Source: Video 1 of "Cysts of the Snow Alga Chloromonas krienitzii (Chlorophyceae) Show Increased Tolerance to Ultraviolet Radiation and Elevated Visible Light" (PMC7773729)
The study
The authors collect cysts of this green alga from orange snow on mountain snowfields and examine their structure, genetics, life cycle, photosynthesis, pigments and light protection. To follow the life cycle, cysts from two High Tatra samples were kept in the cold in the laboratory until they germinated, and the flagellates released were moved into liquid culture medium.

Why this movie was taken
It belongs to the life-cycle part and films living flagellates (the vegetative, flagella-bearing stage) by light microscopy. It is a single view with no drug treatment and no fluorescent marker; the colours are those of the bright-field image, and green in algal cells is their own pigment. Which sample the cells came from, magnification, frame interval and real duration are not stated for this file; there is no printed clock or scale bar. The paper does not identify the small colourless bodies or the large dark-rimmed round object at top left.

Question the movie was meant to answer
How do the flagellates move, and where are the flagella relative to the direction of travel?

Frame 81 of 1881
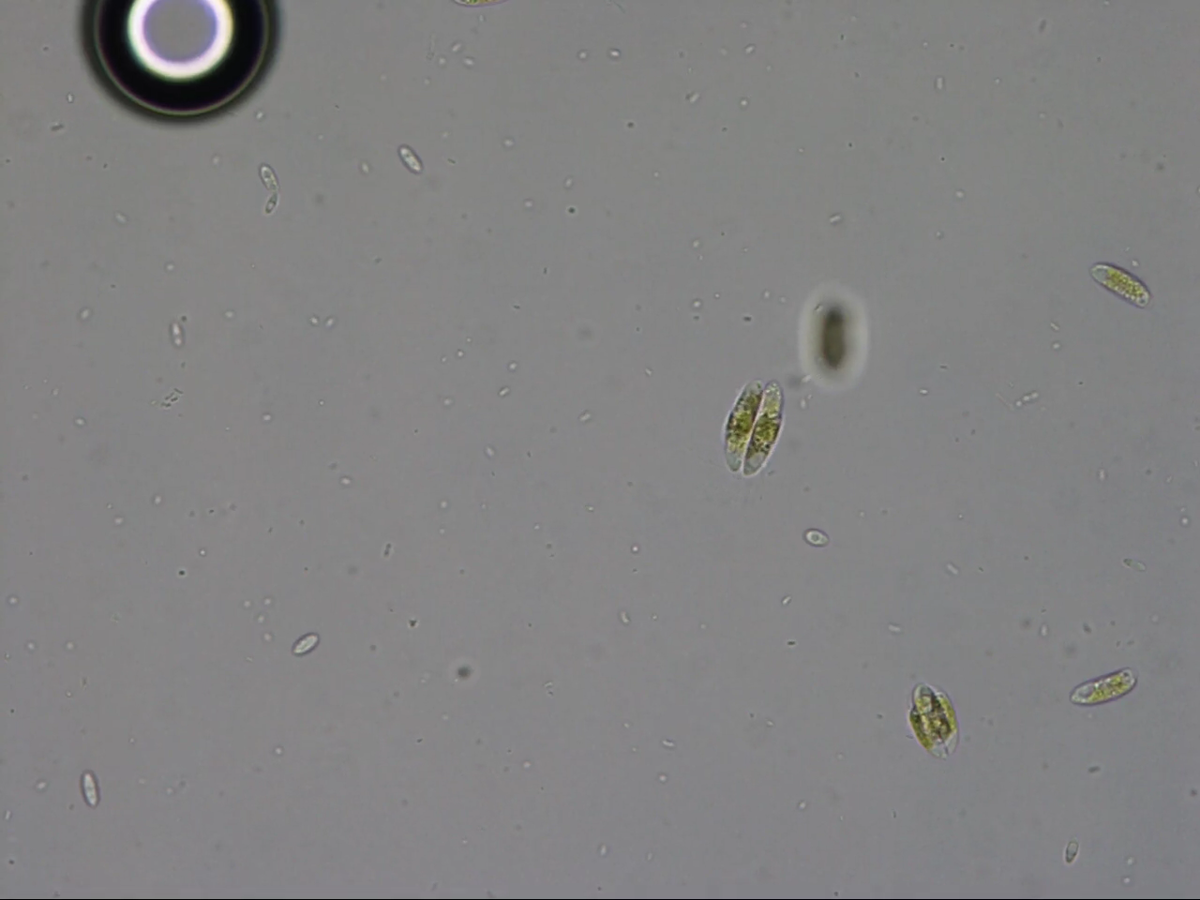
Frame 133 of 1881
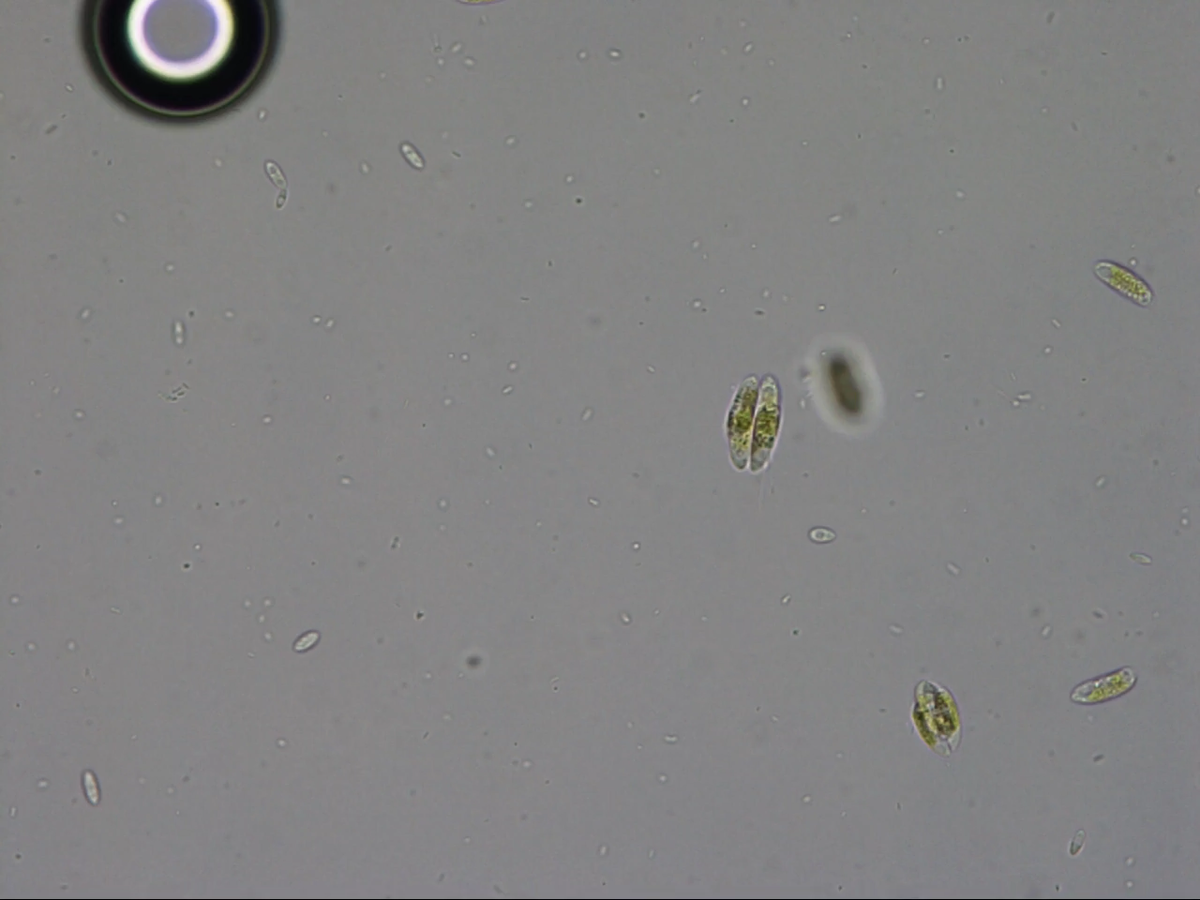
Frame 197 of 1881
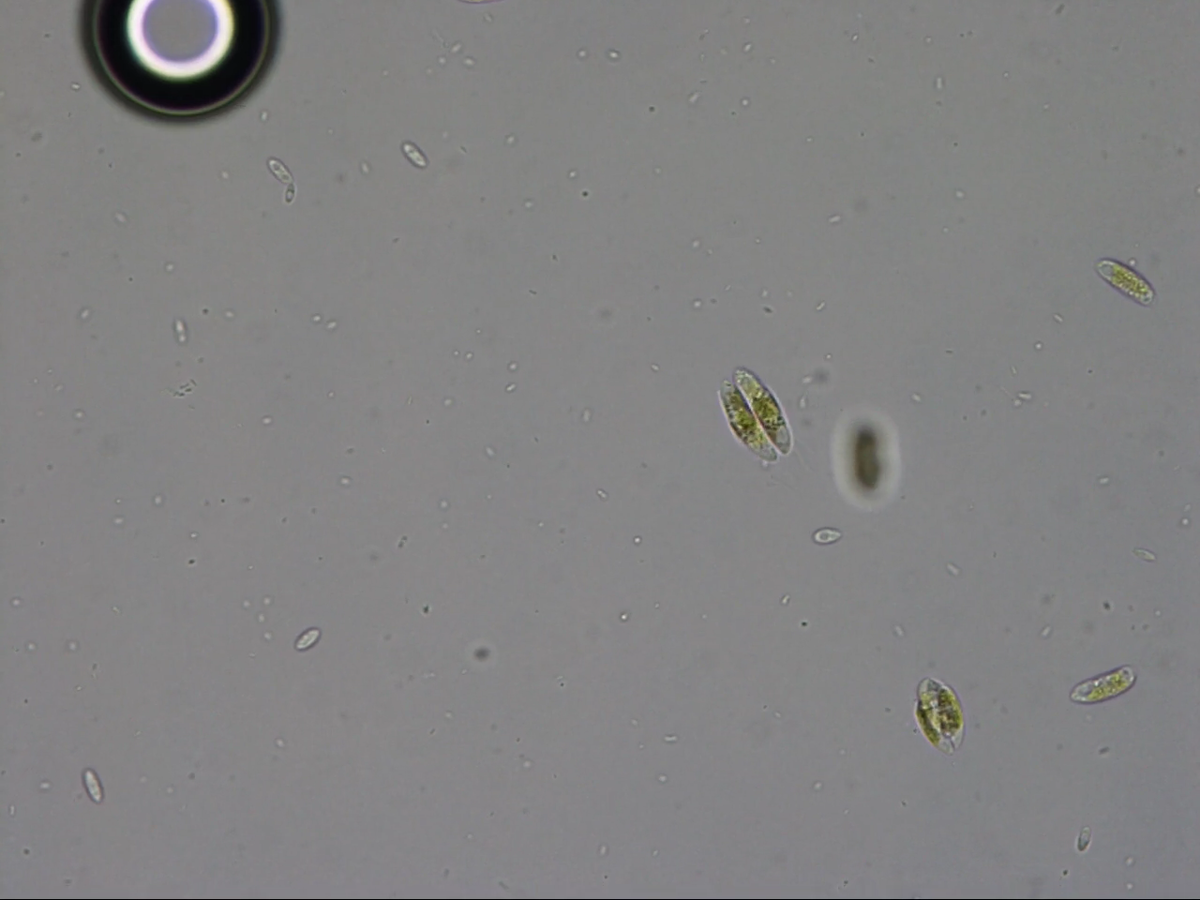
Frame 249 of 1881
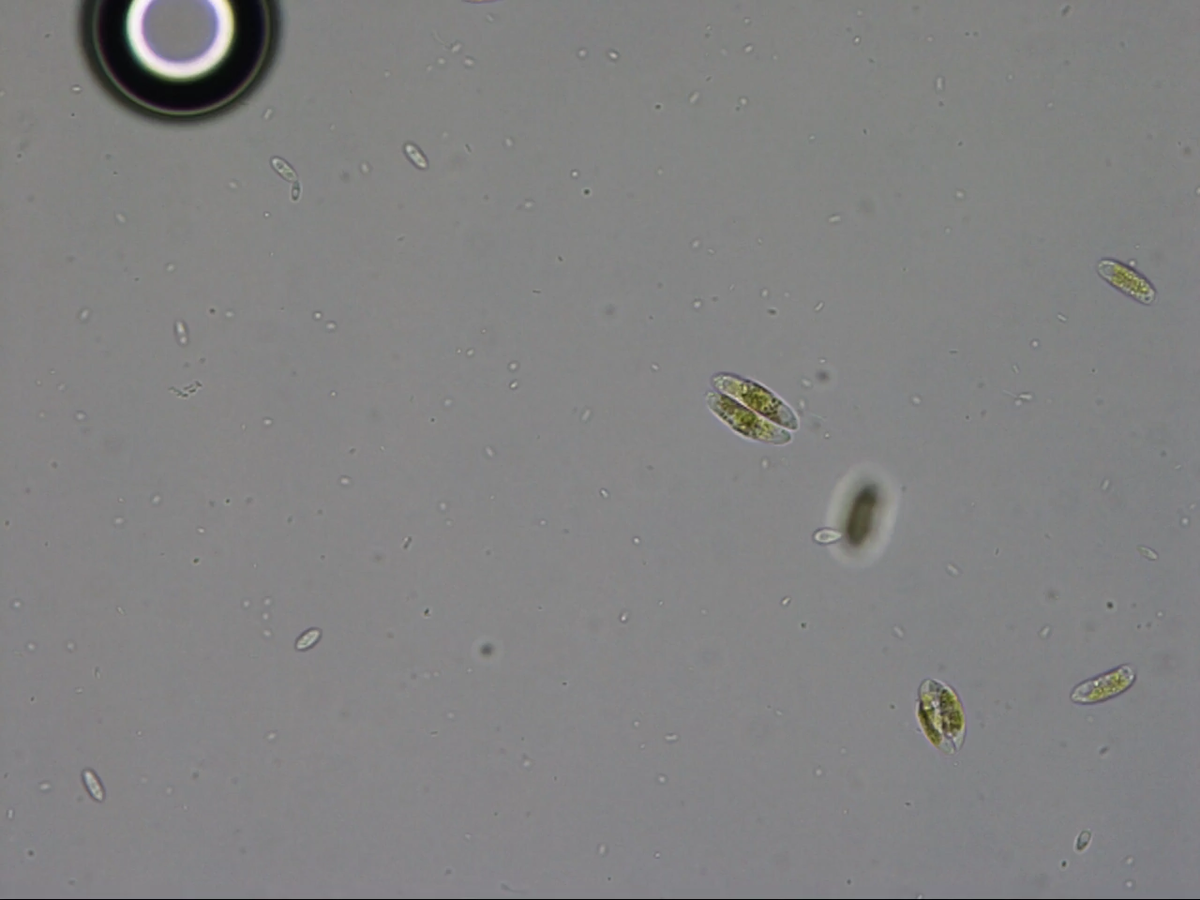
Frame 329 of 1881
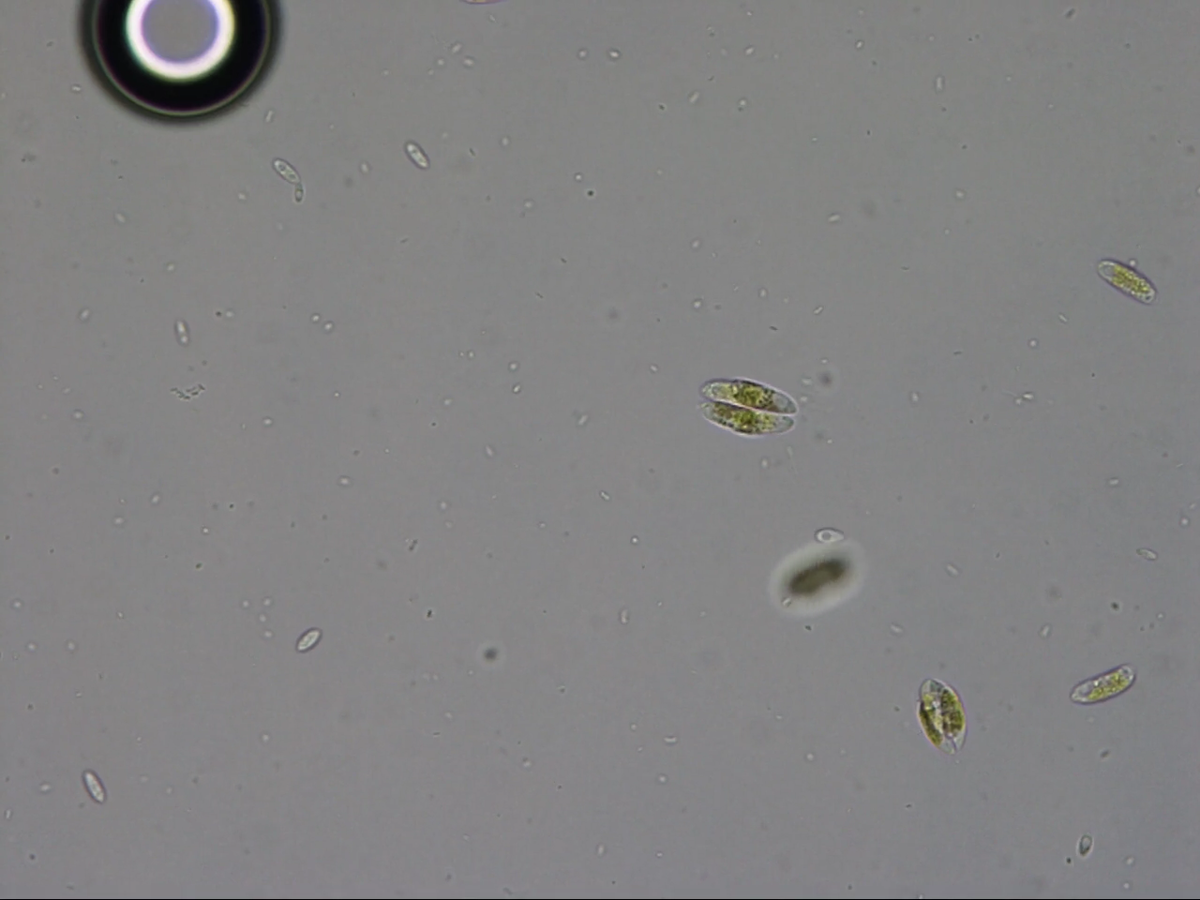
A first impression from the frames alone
The joined pair stalls at almost the same heading once in every turn. Seen: near-complete stalls at about frames 81-133, 921-977 and 1701-1781, separated by roughly a full turn (about 800-850 frames each), while other objects keep moving. The pair passes the opposite heading (around frames 521 and 1382) without a comparable stall, so the effect depends on which end points where. Inference: this polarity favours a one-sided catch, such as a flagellum snagged on the glass or one adhesive spot meeting one cell, over a random lapse in beating. The steady period suggests a nearly constant motor torque against a fixed obstacle.

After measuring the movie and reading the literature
Turning algal sporangium slows repeatedly near one heading
One package of unreleased sister algal cells turning on the spot slowed or stopped on all three passes of one compass heading, but it also stalled at others, and why it slows was not tested.

What this movie cannot test comes first. Nothing in it shows why the object slows: flagellar beating is not resolved, the slide is not rotated, the glass is not imaged and there is no second rotating sporangium or control movie.

The 'two cells joined side by side' are sister cells still in the mother wall. The paper draws this form with flagella, and its video legend names the rotary movement of a quadrisporangium. Turning is therefore known; only the stalls are new.

The file's timing is treacherous: 77 distinct images fill 1881 frames, and about every 98 frames there is a half-length step, shared by the sporangium and a free swimmer. After correction, image registration gives steady one-way turning, median 13.6 degrees per image, over 2.2 turns.

Within this one object, all three passes of one heading were slow, agreeing within about 8 degrees: down to 27-29% of normal speed near frames 105-133, a stop at 949-977, and about 20% at 1729-1753. Both passes of the opposite heading ran at normal speed. Shuffling gives p of 0.002-0.004, and random placement of five episodes 0.0015, rising to 0.011 for eight; both are post hoc. Far-field objects kept changing, and the swimmer kept moving while in view, so images were not simply frozen.

The count also speaks against the first reader. Two of five slow episodes lie elsewhere. One, at 329-341, is as deep as any and returned only weakly on the next pass; another, at 781-833, did not recur. 'Once in every turn' is wrong, and the reader's own refutation criterion, equal stalls at other headings, is partly met.

Mechanism remains inference. The body circles a point roughly under one daughter cell, whose mean position stays within about two pixels. This favours surface contact, but a free swimmer with a constant turning bias has the same geometry. In the first stall the body kept advancing while hardly turning, and the fitted centre shifted about three pixels, unlike a rigid pin. No debris or tether is visible at a catch site. A directional light response or regular pausing cannot be separated, because heading and position are locked and turning is nearly steady. Constant motor torque is untested.

The nearest opened work, tethered human sperm, already shows rotation about a tether with speeds down to zero. What remains is recurrence at one heading in one algal sporangium, three passes long: probably real, probably ordinary contact with the glass, and of low biological weight.

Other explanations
1) Irregular flagellar pauses that coincide by chance (0.3). FOR: 2 of 5 episodes elsewhere, one object, post hoc. AGAINST: p 0.002-0.004, up to 0.011 with 8 random episodes. 
2) Light response to off-axis light (0.1). FOR: held Gonium colonies show drop-and-recovery after a light step (opened). AGAINST: no side light described; should recur every turn smoothly. Not separable from contact here, as heading and position are locked. 
3) Clock-like pausing about every 815 frames (0.1). Heading fits slightly better, but with steady turning and 3 events the two are nearly confounded. 
4) Held images or capture jitter (<0.03): real, but excluded as cause by the swimmer (stalls 1, 2) and far field (all); the p value is unchanged without correction. 
5) Flow from the passing swimmer (<0.05): about 110-130 px away at stall 1, far off at stall 2, gone at stall 3. 
6) Free circle swimming without a tether: not an alternative cause of stalls but of the fixed centre; less likely because the centre barely moves, not excluded.

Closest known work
NEAREST: PMC5680276 (opened): head-tethered human sperm revolve around the tether at a velocity varying between 0 and 0.5 Hz. Same: tethered rotation with near-stops. Differs: explained by beat waveform, not tied to heading. LEFT AS NEW: recurrence at one heading, in an algal sporangium, n=1. 
PMC7773729 (opened): same object, rotation named, stalls not reported. 
PMC12053360 (opened): uniflagellate Chlamydomonas rotating under a coverslip, angle traces; passages read mention no heading-locked stall. 
PMC4354980 (opened): mouse sperm attach transiently and spin. 
PMC3679542 (opened): Chlamydomonas flagella adhere to glass; gliding. 
PMC7582954 (opened): Dunaliella stuck by flagellar bends, body sways about a pivot. 
PMC7616084 (opened): Gonium light response, rival 2.

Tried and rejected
Single-mask segmentation merged with or lost the pair near the swimmer; one script ran out of memory. Replaced by colour-masked moments plus registration. Moments fail in defocus (false +6.8 deg at 713, false near-stop at 1173); registration corrected both. Image freeze, swimmer flow and visible debris at the catch site were not supported. The 20-deg traverse value in a check is meaningless (movie starts near 28 deg). My earlier p of 0.0008 was replaced by 0.002-0.004. Beating during stalls cannot be resolved. All 7 literature searches gave no heading-locked stall in an alga.

